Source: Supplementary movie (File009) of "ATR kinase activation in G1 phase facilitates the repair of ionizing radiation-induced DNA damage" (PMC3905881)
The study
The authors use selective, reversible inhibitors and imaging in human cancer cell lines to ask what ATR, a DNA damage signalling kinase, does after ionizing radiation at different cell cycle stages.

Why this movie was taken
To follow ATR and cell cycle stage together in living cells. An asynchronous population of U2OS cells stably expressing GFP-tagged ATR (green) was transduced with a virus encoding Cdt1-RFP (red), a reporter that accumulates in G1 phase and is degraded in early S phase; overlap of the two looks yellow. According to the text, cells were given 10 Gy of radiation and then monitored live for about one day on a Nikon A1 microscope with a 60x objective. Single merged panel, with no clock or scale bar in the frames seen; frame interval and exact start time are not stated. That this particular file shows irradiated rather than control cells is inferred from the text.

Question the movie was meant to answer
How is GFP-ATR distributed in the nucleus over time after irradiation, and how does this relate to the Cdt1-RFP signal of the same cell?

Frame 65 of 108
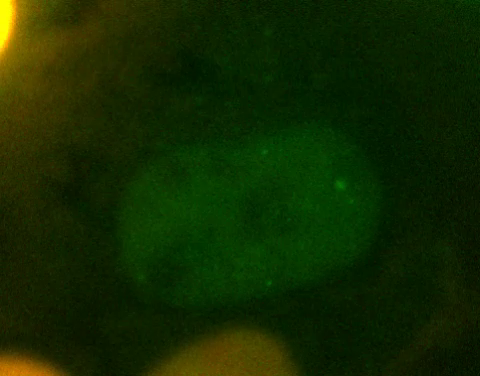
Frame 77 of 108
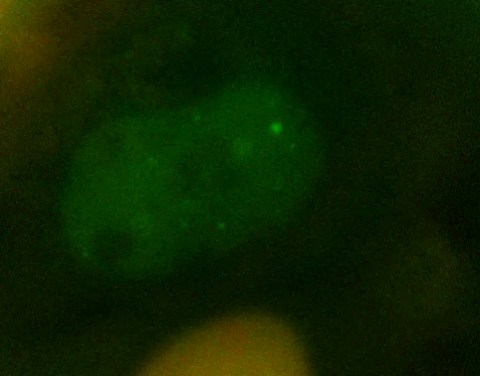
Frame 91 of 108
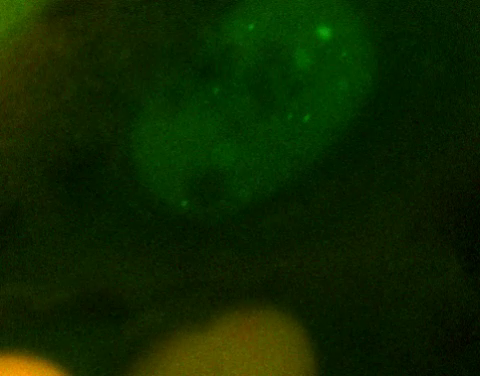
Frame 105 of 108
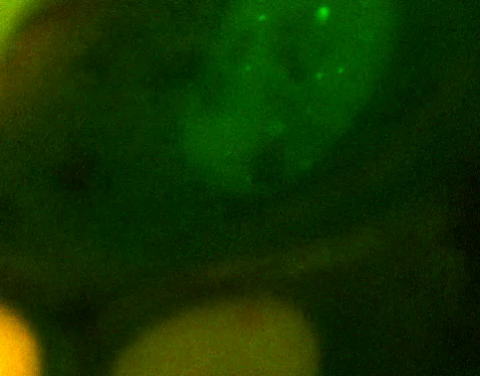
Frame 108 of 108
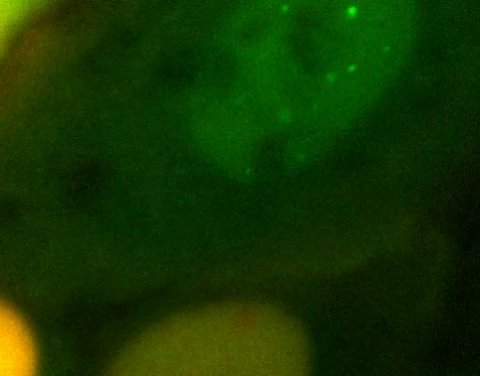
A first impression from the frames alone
Two large ATR bodies grow, approach, and appear to join and round up like a coalescing nuclear body. Seen: two neighbouring hazy patches become lasting broad bodies. One brightens; the other stays a pale disc. They are separate through frame 95, appear as one elongated body at 98, and are single and more compact from 101 to 108 while small foci elsewhere stay separate. Established: resected breaks can cluster, and U2OS cells use recombination at telomeres, with repair proteins at associated PML bodies. Inference: the sequence of pale disc, contact, elongation and rounding suggests condensate-like coalescence of ATR-containing bodies long after Cdt1 loss, perhaps in late S or G2. Overlap in depth is the main alternative.

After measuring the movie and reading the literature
Two ATR-rich nuclear bodies meet and stay joined
Late in a day-long movie of one irradiated human cancer cell, two bright clumps of the repair kinase ATR inside the nucleus move together in under an hour, appear to touch, and stay as one outline for the remaining two hours or more, although whether they truly mix cannot be told.

This is one event, in one nucleus, in one of two movies, without z-stack, body marker or unirradiated movie. Cause, identity and material state are therefore untested.

What is seen is real. In this U2OS nucleus the G1 reporter fades early (red 202 at frame 1, 12 at frame 31). From about frame 53, two broad ATR bodies lie beside the central nucleolus. At 24 h per movie that is roughly half a day in. One body (A) grows brighter. The other (B) looks like a pale disc, but mostly because of focus: at frames 96-97 it sharpens to A's width while its total signal hardly changes. The two close from 29 to 14 pixels over frames 95-97 and form one outline at 98, which persists in 11 of 11 remaining frames, about 2.2 h, with about the summed signal.

Does the nucleus simply bend? Partly. One pair of landmark foci shrinks by 22-34%, though two others change little. Motion fitted to three landmarks still leaves A and B 20-27 pixels apart when one outline is seen. Three points fix that map exactly, so this is a check without an error bar. Overlap in depth is weakened, because both bodies are sharp one frame before joining, but not excluded.

Does the pair fuse and round up? Elongation falls from about 1.4 to 1.16, the range of A alone, noisily and near the image edge. A two-spot fit gives 7.6 pixels at frame 98, falling to 3.6-4.4 at 107-108; single A bodies give a median of 3.4 and up to 5.1. That fits slow rounding. Against it, fits with free widths keep an offset near 6 pixels at frames 100-104, as docking would. I give lasting contact about 75% and true mixing about 45%.

A third large body in the same nucleus did not join, and the second movie has no comparable pair.

The paper uses the movies only for Cdt1 loss. Its GFP-ATR figures show small foci at 75 min. The nearest paper opened shows live fusion of U2OS foci when repair proteins are forced onto telomeres; ATR is listed as visiting PML bodies. What is left as new is one unforced event seen through ATR. A minute-scale z-stack with PML and telomere markers, with and without radiation, would decide it.

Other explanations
1. Docking or tethering without mixing, about 30%. For: free-width fits keep an offset near 6 px. Against: fixed-flux spacing and aspect ratio reach single-body values at f107-108, though these frames are at the image edge.
2. Overlap in depth without contact, about 15%. For: one plane only; conserved flux is equally expected from overlap. Against: both in focus at f97, no re-separation in 11 frames.
3. Nuclear deformation or rolling bringing them together in projection, about 10%. For: S-P shrinks 22-34%. Against: it predicts 20-27 px, not contact.
4. Focus, gain or bleaching artefact, under 5%. Explains B's pale disc, not the lateral approach.
Identity rivals, no marker: clustered radiation breaks about 25%; GFP-ATR overexpression aggregates about 15-20%.

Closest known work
Nearest: PMC11368244 (opened by keyword). In U2OS lacking PML, forcing SUMO, Rad52, BLM or Rad51AP1 onto telomeres makes round foci that fuse live; it cites Zhang et al. 2020 for PML-proficient cells. Same: U2OS, live fusion of repair-protein foci. Left as new: ATR label, no forced tethering, after 10 Gy, n = 1.
PMC3732998 (opened by keyword): review; PML bodies grow after damage and ATR localizes to them. No live merging.
PMC10904543 (opened by keyword): review of APB and repair condensates and coalescence.
PMC2854101 (opened by keyword): PML body assembly; passages returned did not describe merging.
PMC10620078 (abstract only): damaged domains cluster via ATM, mostly in G1.
PMC6814596 (title and references only): telomere clustering in ALT.
From memory, unopened: Barr 2003 and Dellaire 2006 on ATR and PML bodies.

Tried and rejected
My first statement that all landmark distances held within 13% was wrong: S-P shrinks by 22-34%; replaced by the affine test. My first use of the two-spot fit as evidence for a lasting doublet was too strong: single A gives up to 5.1 px apparent spacing. B as a different kind of pale body: rejected, it sharpens at f96-97. A relaxation time for rounding: not claimed, decay is noisy and the last frames are at the edge. Peak brightness and flux as proof of mixing: degenerate with overlap. Repeat in the second movie: no comparable pair.

